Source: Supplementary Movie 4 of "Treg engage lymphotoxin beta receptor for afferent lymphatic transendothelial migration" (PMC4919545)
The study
The authors ask whether lymphotoxin (LT) on mouse Tregs, and its receptor LTβR on other cells, play a part in how Tregs move through tissue and into lymphatic vessels.

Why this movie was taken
It belongs to a set of live recordings of ear explants. Natural Tregs from Lta−/− mice (lacking LTα) were treated with LTβRIg, a fusion protein that blocks ligand binding to LTβR, washed, and injected into the ear pinna of C57BL/6 mice. A companion movie uses the control antibody MOPC21. Ears were removed 4 h after cell injection and imaged by confocal microscopy at 37 °C. Single panel. Green: Alexa 488 anti-LYVE-1, injected to mark lymphatic vessels. Cyan: presumably the eFluor 670-labelled Tregs (colours are not keyed in the frames). Z-stacks 18–24 µm deep, one per minute for 30 min; no clock is shown. Scale bar 32 µm.

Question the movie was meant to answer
How do these treated Tregs move in ear tissue near LYVE-1-labelled vessels, and does their movement differ from that of control-treated cells?

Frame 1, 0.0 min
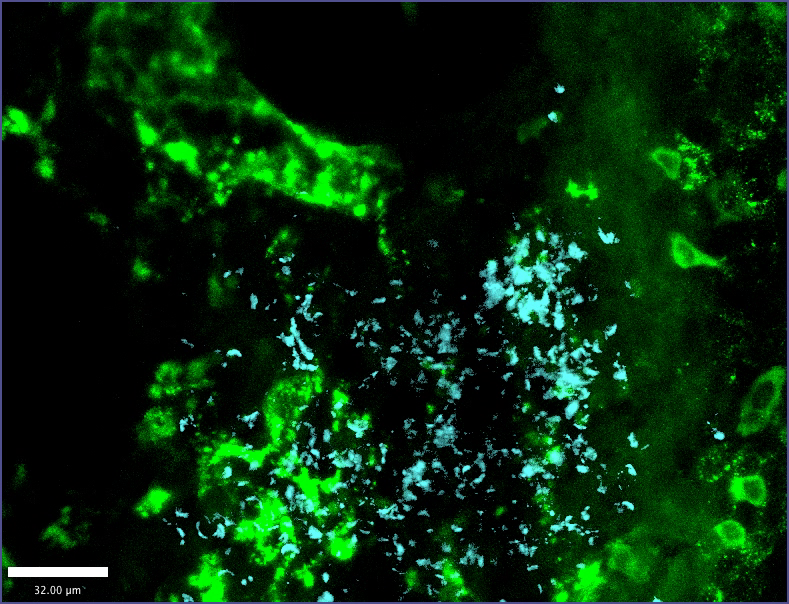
Regulatory T cells sit in the dermis of the ear, within reach of initial lymphatics, the vessels through which they would leave for the draining node. T cells typically crawl through such tissue by amoeboid movement, guided by chemokines such as CCL21, and enter lymphatics between or through endothelial cells. In other work, Treg LTα1β2 engages LTβR on lymphatic endothelium and promotes this crossing. These Tregs lack LTα, so they cannot make LTα1β2. LTβRIg should therefore find little to block on them except perhaps LIGHT, its other ligand. Comparison with MOPC21-treated cells thus tests whether the reagent alters movement without acting through LT.

Four hours after transfer, many Tregs remain crowded in what is probably the injection deposit, with few scattered beyond it. LYVE-1 marks a broad, patchy band, probably a lymphatic wall, largely free of Tregs, and irregular patches where Tregs overlap or lie alongside. Projected depth could create that overlap, so it does not show entry. Separate rim-stained cells may be LYVE-1-positive macrophages. Some Tregs are elongated, as crawling cells are, but many labelled pieces are smaller than a whole lymphocyte and may be partial sections or fragments. Motility cannot be judged yet.

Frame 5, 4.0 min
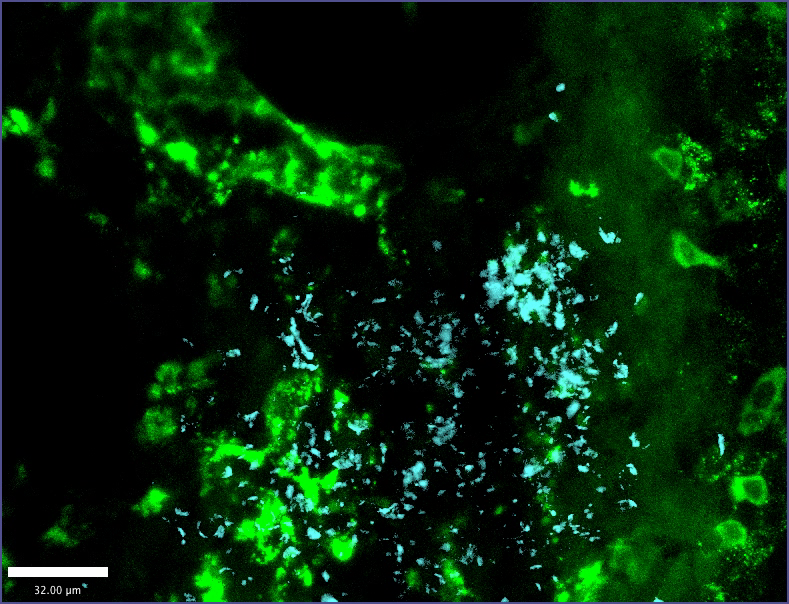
Most Tregs stay where they were: the dense cluster, the elongated cells and the pieces overlapping LYVE-1 patches hold nearly the same positions and outlines for four minutes. LYVE-1 structures are also steady, so tissue drift is not hiding movement. This arrest may be ordinary for the tissue: in other work only about 8.5% of Tregs in untreated mouse skin averaged 2 µm per minute or more (PMC8143438). Crowding, adhesion or poor viability could add to it, and some labelled pieces may be debris that cannot crawl.

A few isolated signals at the edge differ. A Treg near the rim-stained cells changes from compact to elongated, about 7 µm long, while barely advancing, consistent with probing or the start of polarization. Beside the deposit, a small Treg-labelled piece moves about 5 µm together with a faint LYVE-1-positive body that it touches. The body is probably a macrophage that holds or has engulfed Treg material, so this shift need not be Treg crawling. Neither signal enters the LYVE-1 band. Without the MOPC21 cells, this low motility cannot be attributed to LTβRIg.

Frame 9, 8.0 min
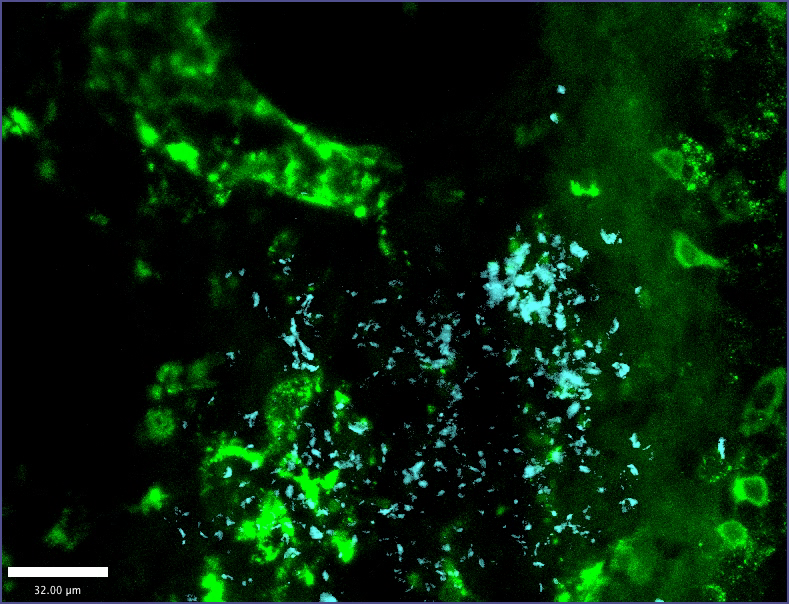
Most Tregs remain arrested, now for eight minutes. The dense cluster, the branched group of elongated Tregs and those overlapping the LYVE-1 patches keep their places, and no Treg advances into the LYVE-1 band. A Treg crawling straight at 2 µm per minute would have gone about 16 µm, and even a wandering one should have left its starting place. Resting behaviour, lasting adhesion, confinement or poor viability would all fit, and these frames cannot separate them.

The Treg that elongated near the rim-stained cells keeps its stretched shape but gains almost no ground, which weakens the idea that it was polarizing to crawl. The small Treg-labelled piece beside the deposit moves back by about 2-3 µm, again together with its faint LYVE-1-positive partner, so the two are probably attached. Some faint Treg signal within the deposit thins without appearing nearby. LYVE-1 dims in the same part of the tissue, so a focus change or bleaching is likelier than departure.

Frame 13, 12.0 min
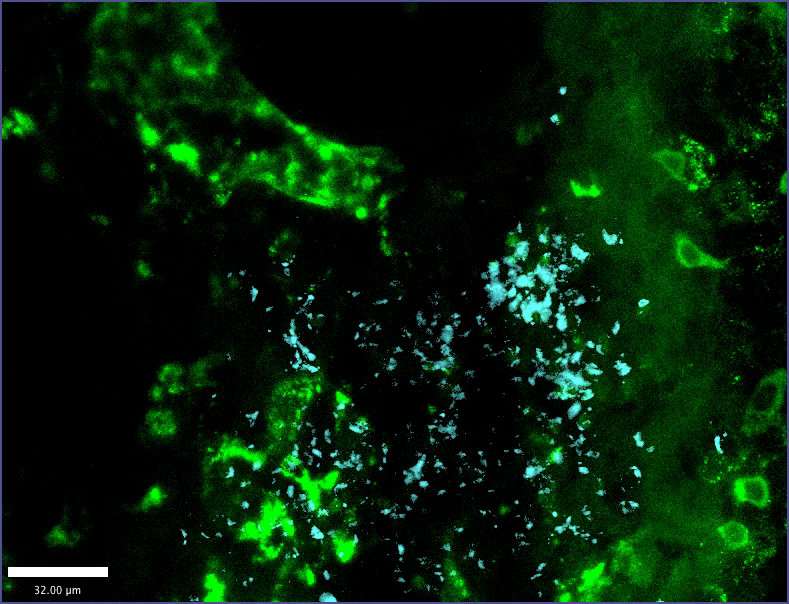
Most Tregs remain arrested for a twelfth minute: the dense cluster, the branched group and the Tregs beside the LYVE-1 patches hold their places, and none enters the LYVE-1 band.

The small Treg-labelled piece at the deposit's outer edge behaves differently. It moves about 4 µm away from the LYVE-1 band, and the faint LYVE-1-positive body it rests on moves the same distance with it. Their neighbours do not make this shift, so bulk drift is unlikely. Because the pair has already gone out and partly back, this looks like a host cell, probably a macrophage, shuffling with Treg material attached. It need not be a Treg crawling away from the deposit. The elongated Treg near the rim-stained cells shifts only about 2 µm, probably slow probing.

LYVE-1-positive granules on or in one probable macrophage rearrange while the cell stays put. This could be trafficking of bound antibody, hinting that some host cells remain active, but a focus change could do the same. Treg viability remains untested.

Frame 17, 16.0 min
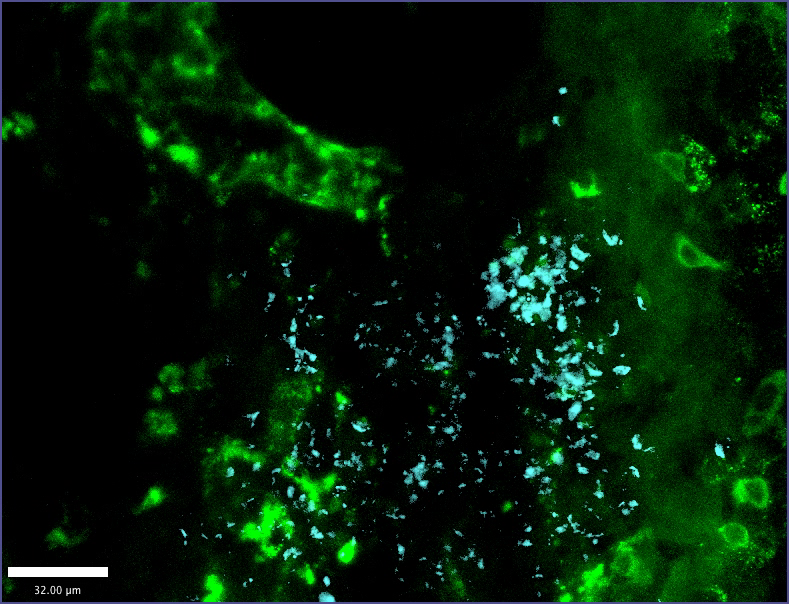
Most Tregs stay arrested through sixteen minutes, but a few isolated cells are active locally. A small Treg beyond the branched group moves about 6 µm toward that group, mostly in the first three minutes, then stalls. Its neighbours do not shift with it, so active crawling is more likely than drift, although a passively carried fragment is still possible. Start-and-stop movement is typical of T cells in tissue.

The elongated Treg near the rim-stained cells shortens into a compact shape almost in place, so it can probably still remodel its actin cortex. At the deposit's outer edge, the faint LYVE-1-positive body changes sides: it moves about 7 µm from one side of its Treg-labelled piece to the other while the piece stretches nearly in place. The body now lies on the side facing the band. A motile cell reversing its polarity would look like this, with the Treg material left at its new rear. These changes make death of every cell in the explant unlikely, without showing how many Tregs are alive.

The branched group looks more broken up while a nearby LYVE-1 patch blurs, so shifting focus could contribute. No Treg enters the LYVE-1 band.

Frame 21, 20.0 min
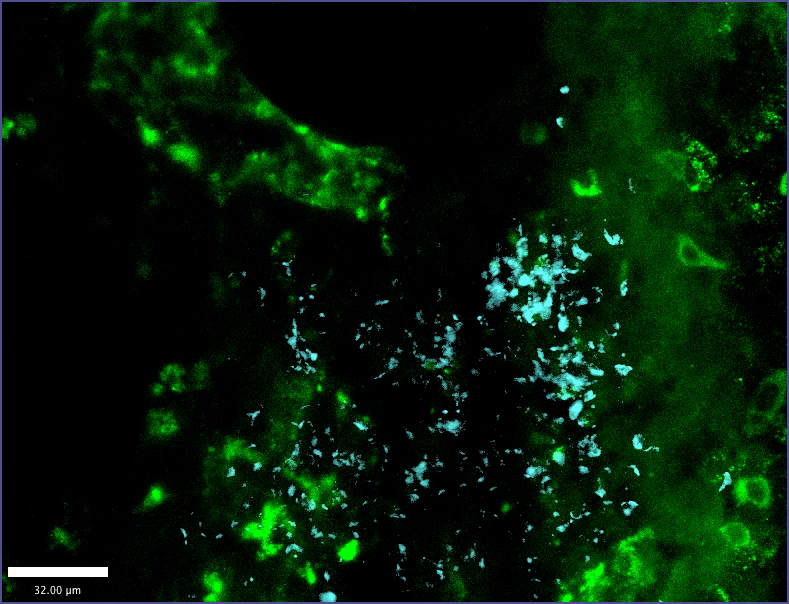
At least one Treg at the margin now crawls, while most of the population remains arrested. The Treg near the rim-stained cells, previously stretching and rounding almost in place, lengthens again and travels about 10 µm in four minutes, advancing at every step. It passes over or under a granular LYVE-1-positive cell and ends close beside a rim-stained one, though contact is unproven. Its neighbours stay put, which favours active amoeboid motility and revises my earlier view that these shape changes led nowhere. At about 2.5 µm per minute, it is above the 2 µm per minute used elsewhere to call dermal Tregs motile (PMC8143438), so it need not be an abnormally slow cell.

At the deposit's outer edge, the faint LYVE-1-positive body sets off toward the side of the dense cluster and travels about 9 µm. Its Treg-labelled piece follows at the rear for about 7 µm, so a host cell is probably carrying Treg material. A small Treg beyond the branched group withdraws about 4 µm, undoing most of its earlier advance. The directions differ, and no Treg enters the LYVE-1 band.

Signal changes within the deposit coincide with LYVE-1 patches blurring or fading, so focus shift probably explains them.

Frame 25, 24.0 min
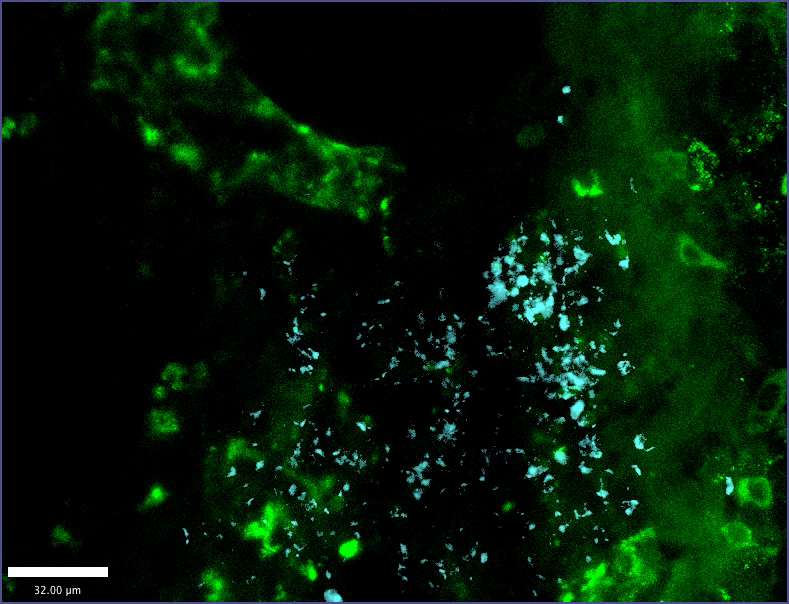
Movement continues at the margin, while most Tregs stay arrested. The faint LYVE-1-positive body keeps travelling along the outer edge of the dense cluster, about 6 µm in four minutes, and its Treg-labelled piece trails about 8 µm behind it along the same path, close to 2 µm per minute. The body leads and the piece stays at the rear, which fits a probable macrophage carrying bound or engulfed Treg material better than a Treg crawling alone. A single cell bearing both labels is also possible. Adjacent Tregs hold still, which argues against drift. The path skirts the deposit and does not lead into the LYVE-1 band, which no Treg enters.

The Treg that had travelled toward a probable macrophage now nearly stops beside it, shifting about 2 µm. It may be pausing in contact or meeting a physical barrier. Another Treg at the deposit's outer edge goes from a solid body to a grainy outline, most clearly in the last minute. With its neighbours still sharp, blebbing or early fragmentation is possible, but so is a change in the cell's own depth.

The branched group thins as a nearby LYVE-1 patch dims, again suggesting focus rather than dispersal.

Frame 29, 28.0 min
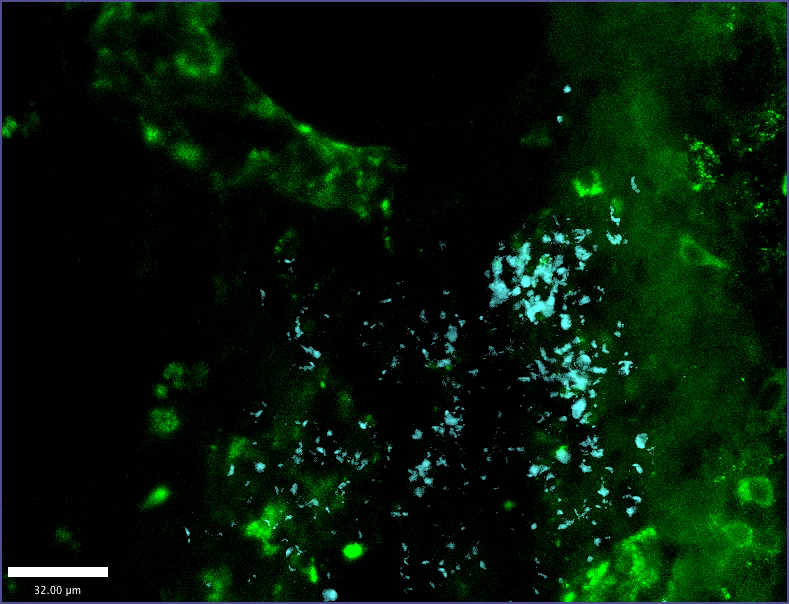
The one sustained journey at the margin continues while the dense cluster stays arrested, and no Treg enters the LYVE-1 band. The faint LYVE-1-positive body travels about 15 µm, close to 4 µm per minute and its fastest run so far. It passes a stationary Treg beside the cluster, where its own Treg-labelled piece briefly merges with that cell at about 26 minutes and then emerges beyond it, still at the rear. The stationary Treg is left in place. The mover is therefore probably a macrophage or other host cell carrying Treg material, and the brief meeting did not set the other Treg in motion.

The Treg with the grainy outline breaks up further at 25 minutes, then shows a continuous, branched body from 26 minutes, with frayed edges at 28. Reshaping or a depth change could explain this better than steady fragmentation. Another Treg keeps a short, thin process and does not advance.

The Treg paused beside a probable macrophage shrinks to a small remnant at 27 minutes and is gone at 28. It probably left the imaged depth; uptake or vessel entry is not shown.

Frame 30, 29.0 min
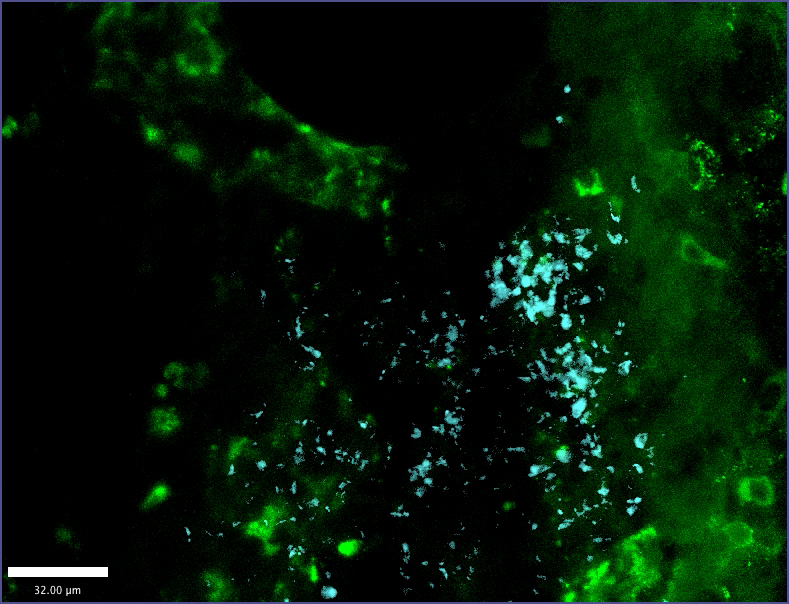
Most Tregs stay arrested through this last minute: the dense cluster, the branched group and the Tregs beside the LYVE-1 patches keep their places, and none enters the LYVE-1 band. The faint LYVE-1-positive body and the Treg-labelled piece behind it also halt, moving less than 1 µm, although one minute is too short to tell a pause from a stop. Tregs at the deposit's outer edge change outline slightly without clear travel.

A compact, strongly LYVE-1-positive body next to the patches, probably a macrophage, shifts about 1–2 µm and becomes more tapered while its neighbours hold still. That is compatible with a small protrusion, but a slight depth change could do the same.

Over the whole recording, one isolated Treg clearly crawls, about 18 µm in 26 minutes, and a few others probe locally. The other long journey belongs to a LYVE-1-positive cell bearing Treg label. Most Tregs do not travel. Resting behaviour, injection crowding, adhesion, poor viability and the LTα deficiency remain possible causes; only the MOPC21 comparison can test whether LTβRIg contributes.

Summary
Tregs leave skin by crawling through dermis to initial lymphatics and crossing their endothelium. In other work, Treg LTα1β2 promotes crossing through endothelial LTβR (PMC8065509), but these Lta−/− Tregs cannot make that ligand. Four hours after transfer, most still crowd what is probably the injection deposit. The dense cluster stays in place from 0 to 29 min, beyond a shared drift of about 2 µm.

A minority at the margins is active. From 0 to 16 min, isolated Tregs stretch, round up or creep a few µm. At 16–20 min one travels about 10 µm toward a probable LYVE-1-positive macrophage, pauses there by 24 min and disappears after 26 min, probably leaving the imaged depth. The longest journey is made by a faint LYVE-1-positive body with a Treg-labelled piece attached from 0 min. It shuffles near the deposit's edge, changes sides of the piece at 12–16 min, then travels about 28 µm along the dense cluster by 28 min, with the piece at its rear. No Treg is seen entering the LYVE-1 band, probably a lymphatic wall. On that side of the tissue, Treg and LYVE-1 signals both fall to about a quarter, while the dense cluster keeps about three quarters. Focus change or uneven bleaching therefore explains the losses better than departure.

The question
The movie answers this partly. It describes the movement: most Tregs stay arrested (compare 0, 8, 16, 24 and 29 min), while one isolated Treg clearly crawls, best seen at 16–20 min, and a few others probe locally. Low motility is not itself abnormal, since only about 8.5% of Tregs in untreated mouse skin are motile (PMC8143438). No entry into the LYVE-1 band is visible, although 30 minutes and a projected stack could miss rare crossings.

In the companion MOPC21 movie, Lta−/− Tregs are arrested in much the same way: tracked pieces have a median net displacement below 0.1 µm per minute in both, and only a few move farther. No clear effect of LTβRIg shows, as expected if these cells lack its main target, but one crowded field each cannot exclude a small difference. The arrest cannot be assigned to LTα loss either; crowding, adhesion and poor viability remain possible.

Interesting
Motility is confined to the margins. Crowding may restrain core Tregs, or they may be dying. The contrast is fairly secure, its cause unknown. Viability dye, and a lower injected cell dose, would separate these.

Some Treg label may travel inside or on host cells. The LYVE-1-positive body leads and the Treg-labelled piece, smaller than a lymphocyte, trails for 12 minutes (16–28 min). In the MOPC21 companion, faint LYVE-1-positive bodies also wear crescents of Treg label, so this does not depend on LTβRIg. That they move together is fairly secure; whether it is uptake, adhesion or one cell with both labels is not. If uptake is common, tracking the label would mistake phagocytes for Tregs. Macrophage reporter mice, unprojected stacks and a pH-sensitive Treg dye would test it.

LYVE-1 granules on or in a probable macrophage rearrange into a ring-like pattern by 24 min while the cell stays put. Antibody internalization or trafficking is possible, which would mean the label itself perturbs LYVE-1. Confidence is low, since a rim-stained neighbour blurs over the same minutes. Acid stripping of surface antibody, endosomal markers and Fab fragments could test this.

